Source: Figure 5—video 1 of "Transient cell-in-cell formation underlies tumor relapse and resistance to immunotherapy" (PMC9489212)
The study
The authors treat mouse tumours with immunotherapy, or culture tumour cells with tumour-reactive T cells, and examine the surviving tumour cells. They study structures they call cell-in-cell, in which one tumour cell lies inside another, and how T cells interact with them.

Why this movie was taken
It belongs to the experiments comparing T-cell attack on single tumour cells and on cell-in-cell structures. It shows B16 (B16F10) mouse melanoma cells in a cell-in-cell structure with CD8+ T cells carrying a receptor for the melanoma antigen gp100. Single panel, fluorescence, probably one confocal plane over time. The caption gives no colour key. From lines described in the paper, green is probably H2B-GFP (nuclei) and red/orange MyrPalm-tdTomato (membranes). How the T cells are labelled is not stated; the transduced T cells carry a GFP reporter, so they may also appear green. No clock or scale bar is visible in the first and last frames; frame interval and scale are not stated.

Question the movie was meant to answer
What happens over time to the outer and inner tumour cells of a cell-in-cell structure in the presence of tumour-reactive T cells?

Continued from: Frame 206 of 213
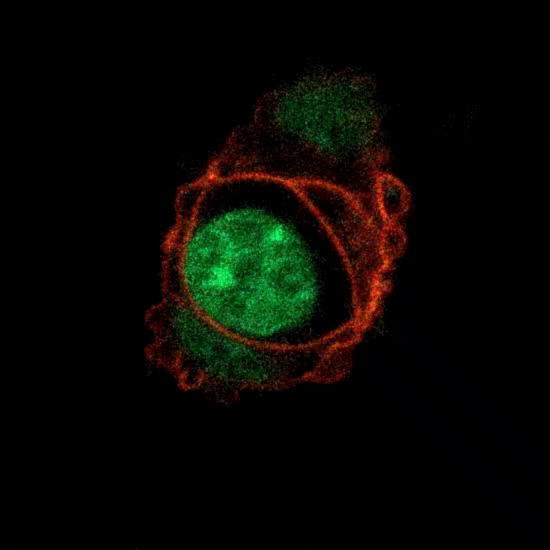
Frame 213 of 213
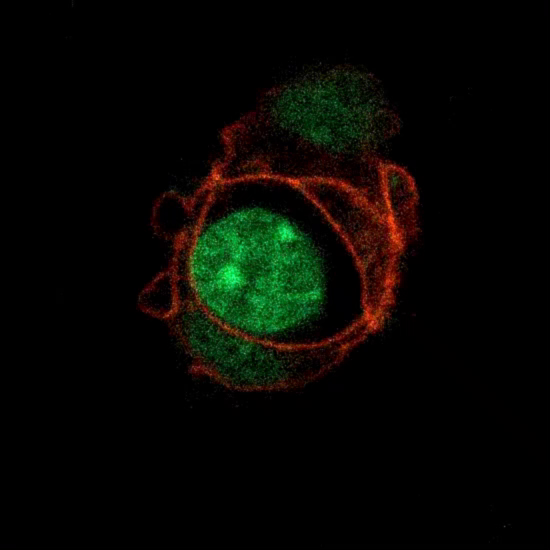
The movie ends with the host still blebbing and repairing its cortex, and with both tumour cells apparently alive. The small blebs crowding the margin beside the host nucleus sink into a smooth outline within about three frames, so they did not signal decline, and the patch at the opposite pole is drawn in. Meanwhile a round bleb swells between the crest and the GFP-positive body and crumples into a knob. Two hollow ones then burst from the nuclear side; the one nearer the host nucleus is already angular by the end. Swelling faster than retraction again fits pressure-driven detachment followed by actomyosin rebuilding.

The inner cell keeps its closed boundary, nuclear size and chromatin foci, and the host nucleus remains uncondensed. A small GFP-positive speck in the rimmed flank compartment has no clear origin.

The probable T cells are still too faint to follow, but the host was touched earlier for over half the movie. Survival of the inner cell is compatible with sheltering but does not demonstrate it, because the contacted host survives too. In other work most single contacts between T cells and B16F10 cells are not lethal (PMC8410835), so the earlier contact may have been sublethal or inert.

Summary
A host B16 cell encloses another tumour cell, so its own body lies between its guest and any T cell outside. Times are frame numbers because the interval is unknown. Very faint rounded bodies, about half the inner nucleus's width and probably T cells, surround the host from frame 1. One stays against its nuclear flank until about frame 130; a second lies beside the opposite flank around frames 120-136. All fade below detection by about frame 150. By frame 10 the host has retracted its tapered pole, and by frame 14 it blebs at several sites. Blebs then come and go until frame 213, typically swelling in one or two frames and retracting over about four. This fits pressure lifting membrane off weak cortex, then actin and myosin rebuilding beneath it, though neither protein is labelled. Bleb sites favour the flank opposite the host nucleus from about frame 47, then scatter around the rim, including the nuclear side, from about frame 137.

The inner cell's boundary bends but shows no gap, and its nucleus stays large. Neither nucleus shows apoptotic condensation. Membrane signal dims overall, probably through bleaching, except for a jump at frames 115-116, where the focus was probably reset and time may have been skipped.

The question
The movie answers this partly. Both the outer and inner tumour cells persist to the end: frames 1, 38, 80, 142 and 213 show a closed inner boundary and uncondensed nuclei. The host blebs repeatedly but recovers, most clearly in frames 47-54, 142-165 and 206-213.

The host survives despite an apparently prolonged contact with a probable T cell, and in frames 93-106 a host membrane process reaches across that cell. No synapse, granule release or killing is reported. The bright GFP-positive body at the host's edge is most likely a tumour-cell nucleus, not a T cell. Survival is compatible with protection within the structure, but not proof: over 90% of single contacts between OVA-specific T cells and OVA-expressing B16F10 cells were survived in another study (PMC8410835). A single-cell comparison and brightly labelled T cells are needed.

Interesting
1. The host blebs throughout without dying, and most large blebs up to about frame 136 open on the flank away from the long-lasting T-cell contact. This could be ordinary melanoma motility, stress from a bulky guest, or repaired perforin injury; the positions argue against damage centred on that contact. I am confident of the cycling, not its cause. Compare hosts and single cells with and without T cells, imaging actin, myosin and calcium.

2. A second membrane line encloses a wedge of membrane-rich cytoplasm beside the inner boundary (clear in frames 116-213), while a third nucleus sits at the host's edge. The structure may contain three cells, or a binucleate host. Another movie from this paper shows several nuclei, of two labels, packed into one rounded structure, so more than two is plausible. I am fairly sure of the border, unsure of its owner. Mix differently coloured tumour cells and take z-stacks.

3. The inner nucleus is bordered by a widening crescent almost free of membrane label, unlike host cytoplasm. It could be organelle-poor inner cytoplasm or vacuolar fluid; a large vacuole around the inner cell and a crescent-shaped host nucleus are typical of entosis (PMC10907354). Rotation may explain the widening. My confidence is low. Cytosolic dye in one cell, LAMP1 staining, or electron microscopy would distinguish them.

